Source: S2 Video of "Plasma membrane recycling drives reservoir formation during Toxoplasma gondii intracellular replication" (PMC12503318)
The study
The authors follow the plasma membrane of T. gondii tachyzoites growing inside human foreskin fibroblasts, using the GPI-anchored surface protein SAG1 fused to a HaloTag as a proxy for the membrane. Tachyzoites replicate by endodyogeny, in which two daughters are built inside a mother cell.

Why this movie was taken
It is part of the live description of the membrane during replication, with a second marker added to stage daughter formation. No knockdown or drug is described for this movie. Magenta is SAG1-Halo, labelled before invasion with a membrane-permeable dye (Janelia Fluor 646 in the methods), so both surface and internal SAG1 present at labelling can be seen. Green is IMC1-YFP, marking the inner membrane complex (IMC), the flattened sacs under the plasma membrane, in mother and daughters. Single merged panel, live microscopy at 37 °C. The printed clock runs from 00:00:00 to 03:30:00, read as hours:minutes:seconds; 15 frames suggest about 15 min apart, though the methods say 20–30 min. Scale bar 1 µm.

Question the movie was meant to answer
How does the SAG1-labelled membrane change in shape and position over time, and how does any change relate in time to the IMC signal?

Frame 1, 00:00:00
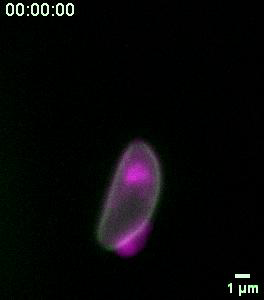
A single *Toxoplasma* tachyzoite sits inside a human fibroblast, where these parasites normally live in a vacuole that is unlabelled here. Its plasma membrane, carrying GPI-anchored SAG1, overlies the IMC, flattened sacs supported by a protein meshwork that includes IMC1. In endodyogeny, two daughter IMC scaffolds grow inside the mother, enclose organelles and acquire plasma membrane only as they emerge (PMC4134349). The movie asks where that membrane comes from: because SAG1 was dye-labelled before invasion, it should mainly follow old protein rather than new synthesis.

The parasite appears to be between divisions or before visible budding, since IMC1 traces one continuous mother outline, about 7.5 µm long, with no daughter scaffolds inside. SAG1 is faint along the sides but concentrated in two pools. One lies inside, beside a dim region that is probably the nucleus. In intracellular tachyzoites SAG1 cycles between surface and internal vesicles (PMC10105704), so this may be Golgi or endosomal SAG1, awaiting export or recovered from the surface. I call that end the front, but both ends are equally narrow and no apical marker is present, so polarity is a guess. The other pool bulges about 0.8 µm outside the IMC on the oblique face beside the opposite, presumed basal end. It may be surplus plasma membrane still joined to the parasite or shed membrane in the vacuole; one frame cannot tell these apart.

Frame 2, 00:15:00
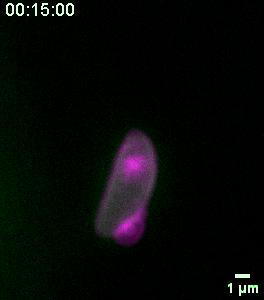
The parasite still shows no visible budding: IMC1 marks only the mother, with no daughter scaffolds inside. Its outline is less crisp, probably because the focal plane now grazes the cell surface, so this is not evidence of IMC breakdown.

Both SAG1 pools persist, so neither is a briefly passing carrier. The internal pool stays in front of the presumed nucleus and looks somewhat more compact, which could be membrane gathering in a Golgi or endosomal compartment or just the new focus. The basal pool is now a rounder sac, most intense where it meets the parasite and tapering forward along its flank. That shape favours plasma membrane lifted off the IMC but still joined to the cell, though a shed vesicle pressed against it remains possible. The sac shifted about 0.7 µm together with the parasite, which fits attachment but could equally be drift of the whole vacuole or stage. If it is attached, excess membrane exists before daughter IMC is detectable.

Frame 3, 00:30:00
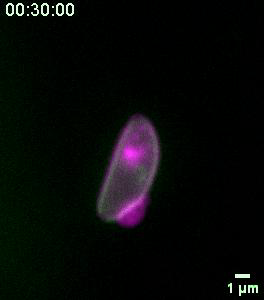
The mother parasite is probably starting to assemble daughter scaffolds: a faint IMC1 patch now lies inside it, near one flank and just behind the internal SAG1 pool, and an even fainter one lies at the same level near the opposite flank. Daughter buds normally begin as a pair just in front of the nucleus, near the duplicated centrosomes and Golgi (PMC4134349), so two patches flanking that site fit an early pair. Both are weak enough that folds of the mother's IMC remain possible; they need to persist and grow to count.

The mother's IMC is still intact. Its outline is crisp again, which supports focus as the cause of the earlier blur, and it runs unbroken between the cytoplasm and the basal sac. The SAG1 sac is therefore outside the IMC at this level and was not released by IMC breakdown. It stays pressed against an obliquely flattened basal face, lifting about 0.9 µm off it, and has moved with the parasite again, by about 1 µm, though shared drift still cannot be excluded. The internal SAG1 pool remains compact, with no visible transfer between the two pools.

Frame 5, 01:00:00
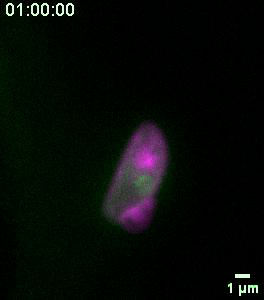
The parasite has probably begun endodyogeny. The faint internal IMC1 patch has persisted through two more time points, is now about 1.3 µm across and clearly brighter, as expected if IMC1 is being added to a young daughter scaffold. The weaker IMC1 patch near the opposite flank has persisted too, about 1.5 µm from the first, so its sister is probably beside it and dimmer because it lies out of focus. Two patches that last and brighten together make folds in the mother's IMC less likely. Their place just behind the internal SAG1 pool, beside the presumed nucleus, fits the usual budding site near the centrosomes and Golgi.

Neither patch shows SAG1 enrichment of its own, consistent with early daughters that have not acquired plasma membrane. The basal sac still bulges, so it was there before daughter IMC became detectable, but it is losing SAG1: its brightest part has dimmed by about a quarter since 00:15, when focus was similarly soft, while the internal pool has not dimmed. Bleaching would have dimmed both. The mother's IMC outline has blurred again, more likely from a focus shift than from breakdown, since the cell keeps its shape.

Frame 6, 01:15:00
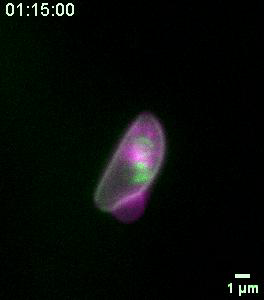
The parasite is now clearly in endodyogeny and appears to be building both daughters. The IMC1 patch behind the internal SAG1 pool has become much brighter, and an IMC1 structure curved like a small dome, about 1.2 µm across, has become visible in front of the pool. This is probably the sister that earlier showed as a faint patch near the opposite flank, now seen from a different angle or in better focus, though I cannot trace it across the interval. Its dimness may reflect depth rather than later assembly.

The mother's IMC remains continuous, including along the basal sac, so budding is proceeding without visible maternal breakdown. The sac still lifts about 1 µm off the IMC, but its outer part carries only about half the SAG1 it had at 00:30 in comparable focus, leaving the brightest band against the parasite. Over the same time the internal pool, between and partly overlapping the scaffolds, has enlarged from about 0.9 to 1.5 µm² and gained SAG1. The whole parasite has not lost signal, so SAG1 may be moving from the sac into the mother, probably by way of her surface and endocytosis, which recycles SAG1 in intracellular tachyzoites (PMC10105704). No carrier between the pools is visible, and overlap with the buds does not show SAG1 entering daughter membranes.

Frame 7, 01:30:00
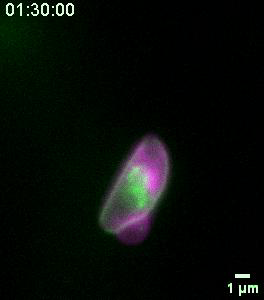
The mother parasite keeps adding IMC1 to her daughters, but they have not clearly lengthened. Internal IMC1 now forms a continuous body about 2.8 µm long beside the presumed nucleus, where there had been two structures. Those two together already spanned about 3 µm at 01:15, so the likeliest change is that the buds now overlap in this view. Internal IMC1 signal has risen by about a third in comparable focus, which fits continued loading of the scaffolds.

The internal SAG1 pool has shifted from between the scaffolds to the flank beside them and stretched to about 2.2 µm. Growing buds may have displaced it, or the cell's contents may have turned; it still does not outline the daughters.

The mother's IMC remains continuous and the SAG1 sac stays against its basal face after another shared shift of about 1.5 µm. The sac still lifts about 1 µm but remains dim, with its brightest SAG1 in a band along the parasite's own surface. That band is where returning membrane would join the mother, but it may equally be where the two membranes overlap in view, so neither uptake nor transfer to the daughters is shown.

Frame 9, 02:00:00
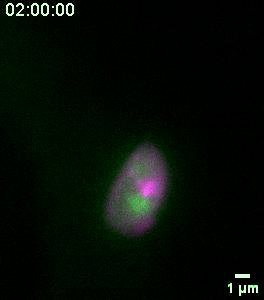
The mother parasite is still in endodyogeny, and its two daughter scaffolds again appear separate. IMC1 forms a bright, rounded body about 1.5 µm across behind the internal SAG1 pool and a faint ring about 1 µm across in front of it, as expected if cup-shaped buds are cut across. Strong defocus means growth over this interval cannot be judged.

The SAG1 pool lies between the buds and touches the rear one, but does not outline either, so the daughters still show no clear plasma membrane.

The basal sac now protrudes much less, leaving a small SAG1 patch almost flush with a broader, rounder basal end. It was still bulging, already dim, at 01:45, so its SAG1 fell first and its shape has changed since. The parasite may be drawing surplus membrane back over its surface, but its whole outline has also shortened, from about 7.8 µm at 01:30 to 6.5 µm, so it is probably tilting. Tilt, or the focus shift that blurs the mother's IMC, could also hide the sac.

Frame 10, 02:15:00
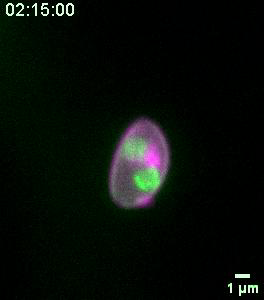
The mother parasite is carrying two daughter buds, now a well-supported pair. In sharper focus, each appears as a distinct IMC1 body about 1.5 to 1.8 µm across. The rear one has a bright curved rim around a dimmer centre, as expected for a cup-shaped scaffold, and the front one is larger and clearer than the faint ring at 02:00, partly from focus. The mother's IMC is continuous around them, so maternal breakdown has not visibly begun.

The basal SAG1 sac is still small, a low patch at one basal corner that lifts only about 0.3 µm off the IMC, against about 1 µm at 01:30, even though the cell edge is crisp. That makes blur a poor explanation for its shrinkage. The mother is still shorter and broader than at 01:30, so a tilted view remains possible. SAG1 around the rest of her surface is about a quarter brighter than at 01:30 while whole-cell SAG1 is unchanged, which fits surplus membrane spreading back over the mother, though tilt could raise this too. The internal SAG1 pool touches both buds without outlining either.

The rear bud's bright rim faces the sac and its dim side faces the pool. If the rim is the closed end of the cup, the daughters or my assumed polarity point the other way; a single view cannot decide.

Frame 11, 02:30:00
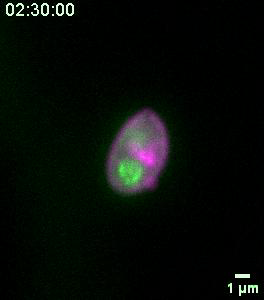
The mother parasite still carries its daughters inside a largely intact IMC, and its contents have probably turned. The rear bud has crossed about 1 µm to the opposite flank and now appears as a nearly closed IMC1 ring, as when a cup-shaped scaffold is seen more end-on. It remains about 1.6 to 1.8 µm across, so there is no clear growth. The front bud has become diffuse, more likely by leaving focus than by disassembling.

The basal SAG1 patch has shifted the other way and again juts out as a dim lobe with a notch beside it. These opposite shifts suggest that the whole parasite rolled, though the bud may have moved independently. The renewed protrusion weakens my reading that surplus membrane had spread back over the surface: viewing angle may explain much of the earlier shrinkage.

The internal SAG1 pool now slants between the buds, with a fainter arm toward the front one. This could be Golgi or endosomal membrane reaching both daughters, but SAG1 outlines neither.

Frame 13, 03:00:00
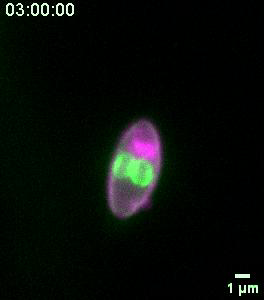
The mother parasite now shows both daughters side by side, the clearest evidence so far of paired endodyogeny. Each IMC1 scaffold has two bright walls around a dimmer middle, as expected for a cup or barrel seen from the side. Each is about 1.8 µm long, so most of the change from the closed ring, which opened to a C at 02:45, is probably orientation. Their IMC1 signal reaches the top of the display range, so further loading cannot be judged. The mother's outline also became longer and narrower, supporting a roll or tilt, so my "front" and "rear" buds were probably a side-by-side pair seen obliquely.

The return to a long profile tests the sac: only a small SAG1 lobe persists near the basal end, lifting about 0.2 µm off an unbroken maternal IMC. Tilt is therefore a weaker explanation for its shrinkage, although rotation about the long axis could still hide part of it. SAG1 has not fallen over the whole cell, so the missing sac protein was more likely redistributed than lost.

The internal SAG1 pool has broadened and brightened and now lies in front of both scaffolds, touching them without outlining either. Because the Golgi is partitioned into daughters as they elongate (PMC4134349), this position makes an endosomal or other maternal compartment more likely, though SAG1 does not identify it. The daughters still lack visible plasma membrane.

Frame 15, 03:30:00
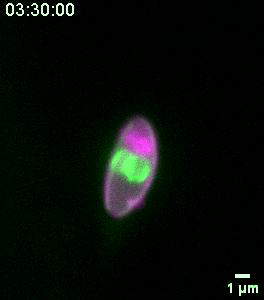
The mother parasite is still holding two side-by-side daughter scaffolds, and they have not visibly elongated. Each is still about 1.7 to 1.8 µm long, and the brief dimming of one IMC1 scaffold was probably defocus. In other live work daughters elongate over about 3 hours and emerge 180–210 minutes after initiation (PMC4134349), so short scaffolds 3 hours after the first IMC1 patch suggest slow growth, perhaps from imaging stress, although tilt could hide some length.

The internal SAG1 pool is essentially unchanged since 03:00, about 2 µm wide and in front of both daughters. It still borders the scaffolds without outlining them, as expected of a maternal compartment that has not been delivered to daughter surfaces.

The basal SAG1 lobe persists, lifting under 0.3 µm, with a SAG1 band slanting inward where the mother's surface looks indented. This could be plasma membrane folded into the pellicle, or the lobe seen obliquely; uptake is not shown. The movie ends before visible maternal IMC breakdown or daughter emergence. It shows excess SAG1 membrane preceding detectable buds and SAG1 shifting from that excess to the rest of the mother, but not its delivery to the daughters.

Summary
A *Toxoplasma* tachyzoite divides by building two daughter IMC scaffolds inside a mother that keeps her own IMC and plasma membrane. At 00:00 the mother had no visible daughters, but pre-labelled SAG1 already formed an internal pool in front of the presumed nucleus and a sac lifting 0.8–1 µm outside the IMC near the presumed basal end. Two faint IMC1 patches appeared at 00:30, one much weaker, and persisted at 01:00. The pair was bright at 01:15 and lay clearly side by side by 03:00. The sac changed in two steps. Its outer part lost about half its SAG1 between 00:30 and 01:15 while still bulging; between 01:45 and 02:15 the bulge fell to about 0.3 µm. It stayed that small at 03:00 and 03:30, when the mother was again long and side-on, which favours real shrinkage over tilt, although rotation about the long axis could hide part of it. Over the same period the internal pool and the rest of the mother's surface gained SAG1, and the whole-cell signal did not fall. The mother's IMC was continuous whenever in focus, and the movie ends before daughters emerge.

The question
The movie answers this partly. SAG1-labelled membrane bulges outside the IMC before daughter IMC1 is detectable (00:00, 00:15). It starts losing SAG1 as the buds first load IMC1 (00:30–01:15) and flattens while both daughters are still short and the mother's IMC is intact (02:00–03:30). Surplus membrane therefore needs neither visible buds nor maternal IMC breakdown to form. Steady whole-cell SAG1 favours redistribution within the parasite over shedding, but no path is seen. In the companion SAG1-only movie (S1), a similar reservoir stays joined to the mother's flank for hours, thins, and is still present when daughters emerge; its caption says the reservoir is later reabsorbed. That supports an attached reservoir here and suggests that the remaining lobe may last until emergence. SAG1 never outlines a daughter, as expected if daughters take the maternal membrane only on emerging (PMC4134349). This is one cell, with changing focus and orientation and no apical marker. Some IMC1 cup rims seem closed toward the sac, so which end is basal is uncertain.

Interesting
1. The sac dims before it flattens, and both happen before emergence. Membrane may flow back over the mother, or SAG1 may be internalised and feed the growing internal pool. I am moderately confident of the redistribution and have low confidence in the route. Volumetric imaging, photobleaching of the sac and a surface-only SAG1 label would separate these.

2. Old SAG1 stays in an internal pool for 3.5 hours, and the pool grows from about 0.9 µm² at 00:30 to 2 µm². SAG1 is known to cycle between surface and internal vesicles and to pass to daughters (PMC10105704), so this may be an endosomal store refilled from the surface. Growth is fairly clear, but identity is uncertain. Golgi and endosomal markers, plus photoconversion of surface SAG1, would test this.

3. Daughter IMC1 greatly outshines the mother's, yet the scaffolds do not visibly lengthen between 02:15 and 03:30, when other live work would expect emergence soon (180–210 minutes after initiation, PMC4134349). IMC1 may load densely before elongation, or imaging may have slowed budding. The brightness difference is clear, but the stall is uncertain because of tilt. Three-dimensional measurements at lower light dose, with an apical or basal bud marker, would help and would also settle polarity.

